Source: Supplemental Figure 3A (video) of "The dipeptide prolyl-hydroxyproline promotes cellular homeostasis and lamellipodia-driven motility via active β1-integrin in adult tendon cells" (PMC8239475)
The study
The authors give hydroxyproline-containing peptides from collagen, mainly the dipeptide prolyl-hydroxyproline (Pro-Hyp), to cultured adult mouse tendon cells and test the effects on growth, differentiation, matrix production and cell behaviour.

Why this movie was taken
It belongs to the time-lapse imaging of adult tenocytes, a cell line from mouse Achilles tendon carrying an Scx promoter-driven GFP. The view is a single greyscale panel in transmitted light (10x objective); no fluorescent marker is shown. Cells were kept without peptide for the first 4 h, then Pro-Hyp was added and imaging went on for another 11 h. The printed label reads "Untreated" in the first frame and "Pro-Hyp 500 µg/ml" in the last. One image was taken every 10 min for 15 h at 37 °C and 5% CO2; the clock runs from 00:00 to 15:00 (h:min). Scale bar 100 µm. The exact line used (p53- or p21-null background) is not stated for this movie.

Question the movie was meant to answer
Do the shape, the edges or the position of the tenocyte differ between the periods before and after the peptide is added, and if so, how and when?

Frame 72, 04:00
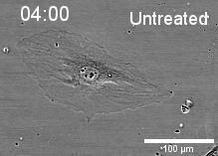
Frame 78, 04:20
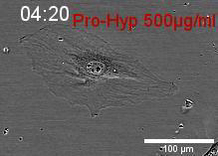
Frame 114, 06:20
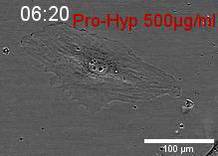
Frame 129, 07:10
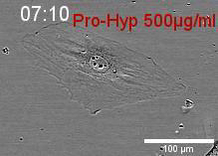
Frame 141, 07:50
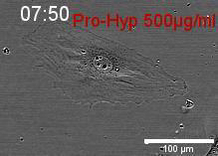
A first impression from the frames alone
The projected nuclear area stays flat before the peptide, then grows by about half or more. The earlier notes tracked nuclear position and rotation but not size. By eye against the scale bar, the nucleus measures about 26 x 21 µm at 00:00 and 25 x 22 µm at 04:00. It is about 30 x 25 µm at 07:10, 31 x 27 µm at 11:20 and 33 x 28 µm at 14:10-15:00. The area therefore changes little in the untreated 4 h and rises perhaps 1.5-1.7 fold afterwards, with part of the gain before the neighbour's lamella approaches at 08:10. Nuclear growth is expected when a cell moves through S/G2, and loss of p53 or p21 would weaken the brakes on that progression. Flattening under a spreading or tensed cell, or swelling, could give the same projected area. This would be a before/after difference independent of the noisy edge cycling. My hand estimates carry roughly 10% error per axis, and growth may simply follow the cell's own cycle clock.

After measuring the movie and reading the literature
Tendon-cell nuclei enlarge with or without the peptide
The nucleus of this tendon cell stays the same size for about four to five hours and then grows about 1.7-fold after the peptide is added, but the one untreated cell that could be measured grew its nucleus at about the same relative rate, so a peptide effect is not supported.

Limits first. Only three cells could be measured: this one, a second at 500 µg/ml (mmc7) and one untreated (mmc4). None carries a cell-cycle marker, nuclear height is not recorded, and the two 200 µg/ml cells could not be fitted. The cause of the growth is therefore inferred.

The first reader's observation holds. An ellipse fitted to the nuclear rim at 91 time points gives 317 ± 9 µm² over the first 4 h, then a nearly straight rise of 24 µm²/h to about 546 µm² at 14-15 h, 1.72-fold. The bend falls at 4.9 h in the preferred fit and at 3.7 h in looser ones that sometimes cut off a nucleolus, so whether it follows the peptide, added after 4 h, is not secure. Image sharpness is steady apart from one defocused frame at 04:10, and blur lowers the fitted area.

The suggested before/after difference does not survive the control. In the untreated cell the nucleus goes from 131-143 µm² at 2.5-5.4 h to 220-224 at 14-15 h, whatever path penalty is used. Its rate after 4.9 h, 5.4 %/h, matches the main cell's 5.6; mmc7 grows at 3.9. So 3 of 3 measurable cells grow, 1 of 1 untreated. The reader listed growth in untreated cells as a refutation.

Some results pull the other way. The main cell starts earlier and grows faster than the untreated one between 4.3 and 8 h (6.3 against 1.8 %/h), and the control lost sharpness at 04:10, so its sizes before and after that frame compare less well. mmc7, however, starts no earlier than the untreated cell. One cell per condition cannot decide whether the peptide shifts timing.

Spreading explains the growth poorly in the two cells outlined by hand: cell area +6% against about +30% for the nucleus from 4 to 8.7 h in the main cell, and +19% against about +57% from 4.3 to 15 h in the untreated cell. The outlines are rough, and flattening is not excluded.

The simplest account is interphase growth on each cell's own clock; fading nucleoli late in the main cell are compatible with it. Such growth is known from single-cell nuclear volumes (PMC10850064) and projected areas (PMC9258891). The source paper does not report nuclear size in the passages, Figs. 1, 5 and 6 or the supplement text that I saw. A real test would use its 36 or more cells per condition, with a cycle reporter.

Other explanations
1. The peptide starts or advances nuclear growth (about 10%). For: main cell flat before, break at 3.7-5.3 h; earlier growth than the untreated cell; Pro-Hyp raises proliferation, and mean pERK at 200 µg/ml is already about 3-fold at 3 h, though the starred difference is at 24 h (read off the plot). Against: the untreated cell grows at about the same overall rate; the other 500 µg/ml cell goes only from 342 to 369 µm² from 4.3-5.4 h to 8-10 h and gains less.
2. Flattening under spreading or tension (about 12%). For: cell and nuclear projected areas are coupled in PMC4177564, and both outlined cells did spread a little. Against: nuclear gain exceeds cell-area gain in 2 of 2 cells outlined (outlines by hand, error taken as about 10%). The main cell leaves the field at the top, so it is untested after about 9 h. Height not measured.
3. A common disturbance at 04:10 or later, such as fresh medium, osmolarity or light (about 6%). For: defocus at 04:10 in 5 of 5 movies, the untreated one included. Against: growth is slow and its fitted starts differ; osmotic swelling takes minutes (established knowledge). Whether the control got vehicle or medium is not stated in the Methods passages read.
4. Focus or fitting artefact (about 2%). Against: steady sharpness, blur test, overlays.

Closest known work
PMC10850064 (opened, passages), nearest: nuclear volume of single adherent cells followed over the cell cycle, growing close to linearly. Same: steady interphase growth of single nuclei. Differs: volume, human lines, no peptide.
PMC9258891 (opened, passages): projected nuclear and cell areas followed through the cycle in FUCCI cells, with a roughly constant ratio. Same: projected nuclear area. Differs: known phase; here the nucleus outgrew the hand-outlined cell area.
PMC4177564 (opened, passages): nuclear projected area follows cell spreading; rival cause.
PMC6982277 (opened, keyword search only): Pro-Hyp and mouse skin fibroblast growth (abstract); nucleus and cell-cycle terms matched only its reference list.
PMC8239475 (source, opened): no nuclear size.
Left as new: only that these particular tenocytes do it; no new phenomenon.

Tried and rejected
Differential-evolution fitting (no output). Single-frame best ellipse in the main movie: bistable between rim and inner ring, replaced by a continuity path. First control fit locked onto perinuclear granules before 2.5 h and gave a false fall from 250 to 145 µm²; redone with a tighter, hand-placed track. mmc6 fits failed at about 2.3-4.7 h and after about 10 h in both attempts, and mmc5 has no visible rim; neither is counted. Literature searches for Pro-Hyp and nuclear size found nothing relevant.

